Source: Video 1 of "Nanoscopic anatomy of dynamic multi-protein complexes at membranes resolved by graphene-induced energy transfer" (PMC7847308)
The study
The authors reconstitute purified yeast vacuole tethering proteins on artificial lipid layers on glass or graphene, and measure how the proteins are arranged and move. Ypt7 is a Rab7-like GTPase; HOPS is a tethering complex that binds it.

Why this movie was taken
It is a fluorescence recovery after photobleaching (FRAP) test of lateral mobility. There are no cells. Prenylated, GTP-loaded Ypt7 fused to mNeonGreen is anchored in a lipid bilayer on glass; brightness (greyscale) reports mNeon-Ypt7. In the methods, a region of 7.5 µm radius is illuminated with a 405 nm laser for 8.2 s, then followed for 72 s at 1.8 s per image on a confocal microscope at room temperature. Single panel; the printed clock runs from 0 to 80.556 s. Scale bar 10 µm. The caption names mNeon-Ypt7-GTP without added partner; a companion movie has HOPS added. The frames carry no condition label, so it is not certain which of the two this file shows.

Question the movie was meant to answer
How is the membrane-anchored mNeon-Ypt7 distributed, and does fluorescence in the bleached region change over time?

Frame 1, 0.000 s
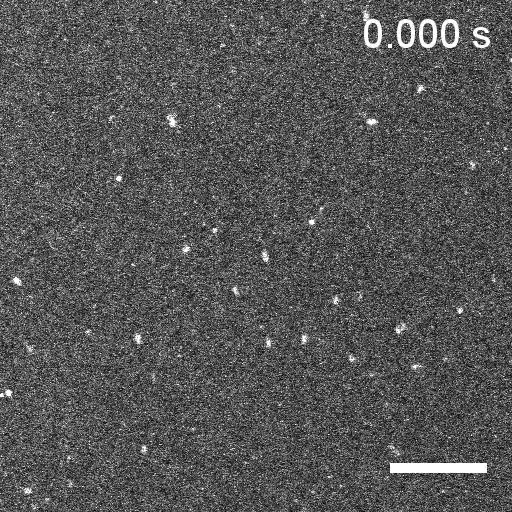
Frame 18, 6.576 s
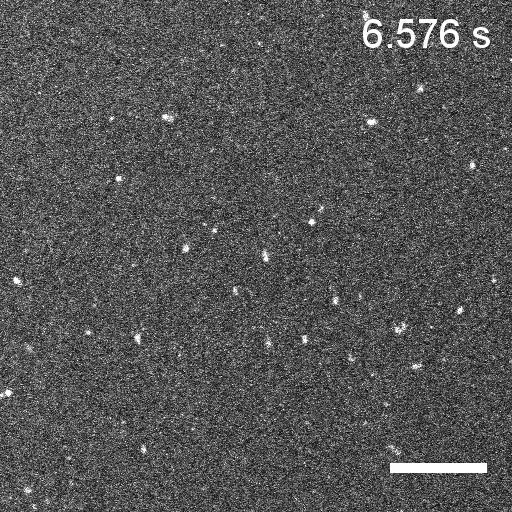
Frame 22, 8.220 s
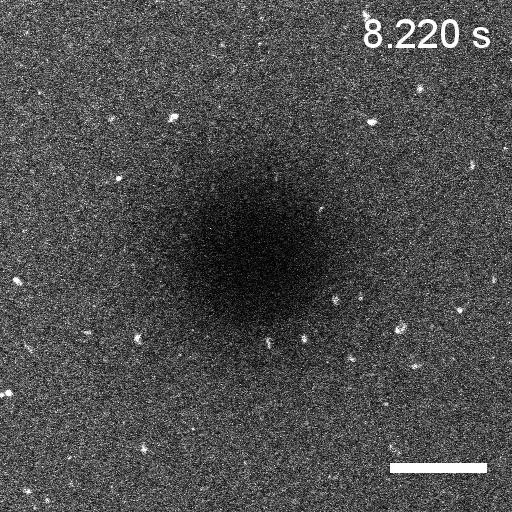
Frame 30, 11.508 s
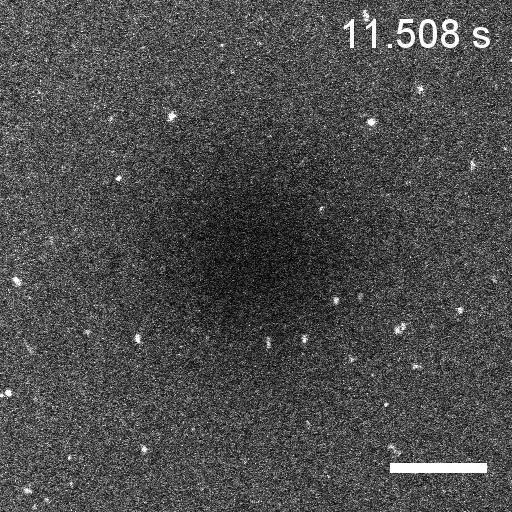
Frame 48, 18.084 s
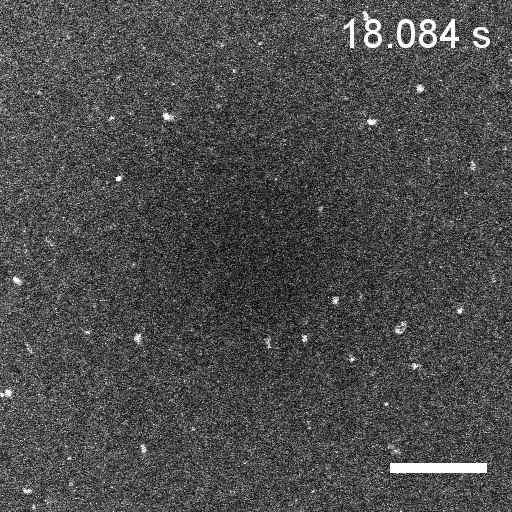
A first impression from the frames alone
The stated 8.2 s bleach equals the clock time of the first post-bleach image, so the bleach length needs checking. The printed clock advances in 1.644 s steps, and five steps give 8.220 s, the time stamped on the first bleached image. The remaining 72.336 s matches the 72 s follow-up in the methods, although 1.644 s does not match the stated 1.8 s per image. The '8.2 s illumination' could therefore be the pre-bleach period reported as bleach time, or a real bleach of the same length that the clock omits. The diffusion estimate drawn from the blurred rim (3-4 µm²/s) depends on this. The movie favours a long bleach: the layer is dimmed to about 15 µm while puncta 8.6-10 µm out stay bright. At 3-4 µm²/s, Ypt7 could spread only about 4-5 µm in one clock step but about 10-11 µm in 8 s. Mobile Ypt7 may thus act as an independent timer of the bleach.

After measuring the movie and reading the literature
Membrane protein spread reveals a hidden long bleach
In this one movie the dark halo around the bleached spot fits a laser exposure of roughly 5 to 12 seconds rather than under 2 seconds, so the stated 8.2 s bleach is plausible and the printed clock, which advances only 1.6 s there, probably leaves it out.

First, what cannot be settled: no acquisition timestamps or bleach settings are available, and only one movie shows Ypt7 alone. The bleach length is inferred from how far the protein spread.

Ypt7 anchored in a fluid bilayer keeps moving while a laser bleaches part of the layer. The longer the laser stays on, the more protein wanders in, is bleached and wanders out. The finding asks whether the stated 8.2 s bleach was real or copied from a clock that reads 8.220 s on the first bleached image.

The timing facts hold. There are 50 images, five before bleaching, at 1.644 s steps; five steps give 8.220 s and 72.336 s remain. Methods give 8.2, 72 and 1.8 s.

Immobile puncta record where light fell. All five bright ones within 7.3 um vanished; all five at 8.9-12.3 um survived, while the mobile layer at 9-12 um was down to 0.68. Two dim puncta near 8.5 um did lose light, so some spill just past the edge is possible. Where HOPS holds protein in place, the same bleach leaves a sharp disc. The wide rim is therefore mainly movement.

The first image fixes only diffusion coefficient times bleach time. The recovery then gives about 4.4 um2/s and favours a bleach near 8 s: chi2 149 at 8.2 s, 326 at 1.6 s, 649 for a flash. The rejection of a short bleach held in four of four quadrants, five of five display gammas, with early images dropped, with an unrecorded wait and with two mobile species. Three of three synthetic sets were classed correctly. The exact length is softer. The best value moves from 5 to 12 s with gamma, and to 12-15 s when all 45 bleached images are fitted, with worse agreement. Video 2 also disfavours a short bleach, but weakly.

So the bleach was most likely real and long, and the clock leaves it out (inference). The DNA experiment points the same way: a stated 10 s bleach, but 4.9 s on its first bleached image. Why 8.2 matches five steps is untested.

A modest consequence, inferred: with a depleted surround, incomplete recovery may overstate stuck protein. The fits need 4-5% immobile Ypt7, while the published curve levels near 0.8. The paper's contrast with HOPS is not overturned.

Diffusion during bleaching and its bias are established (PMC6451077). This clarifies one movie's clock; it is not new biology.

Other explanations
1. The 8.2 s is the pre-bleach period misreported; the true bleach was 1.6 s or less and fits the clock. For: exact numerical match. Against: chi2 at least 170 worse; worse in 4 of 4 quadrants and 5 of 5 gammas. About 8%.

2. Short bleach, then an unrecorded wait. For: a wait also widens the rim, and it narrows the gap. Against: with a wait of up to 10 s allowed, 328 (T=0), 254 (0.8 s) and 204 (1.6 s) against 149 (8.2 s); a wait refills the centre. About 5%. The clock would still be missing time.

3. Stray bleaching light beyond the disc. For: a 2 um soft edge improves short-bleach fits (296 at T=0; best 255 at 5 s), and with that edge T=8.2 s fits badly (442); Video 2 has a shoulder of 0.86-0.89 at 8.5-9.5 um; 2 dim puncta near 8.5 um dimmed. Against: no soft-edge fit beats the sharp-edge 149; 5 of 5 bright puncta at 8.9-12.3 um survive. A small contribution is likely; about 5% as main cause.

4. Two mobile populations. Against: 314 at 1.6 s vs 145 at 8.2 s. About 2%.

5. Display scaling. Offset -0.1 to 0.2 and gamma 0.6-1.6 change the best T but not the rejection of a short bleach; 15% of central pixels are near black.

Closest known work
PMC6451077 (opened) is nearest: pixel-based FRAP model with diffusion during several bleach frames; ignoring them makes recovery-curve D too small and pixel-based D too large. Same physics and same kind of fit. Difference: it takes bleach duration as known; here duration was the unknown. What is left as new is only this application to one movie's clock.

PMC4936743 (opened by word search, no match; abstract): membrane FRAP with different bleach areas.

PMC4479983 (opened by word search, no match; abstract): simulation-based D for arbitrary bleach shapes.

PMC3415426 (not opened, abstract only): bleaching during imaging.

A search for Ypt7/HOPS mobility (titles and openings only) showed nothing on this timing.

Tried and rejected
Bleach length from the first image alone: only D x T is determined. First full fit: parameters at limits, large misfit, not used. A check and one run of a check stopped on coding errors and were repeated. Missing fluorescence alone (1.44 nominal disc areas within 16 um, 1.58 within 20 um): depends on bleach strength and background; a rough perfect-sink estimate from it would by itself allow 1-2 s, so it does not support a long bleach. Uniform-disc instantaneous formula: D = 2.0, or 3.1 um2/s with the start offset at its limit, against 4.4. Video 2 with D fixed at 4.4 um2/s: much worse fit, best near 3-5 s (340-341; 346 at 8.2 s, 352 at 1.6 s), so it is not a strict timer.

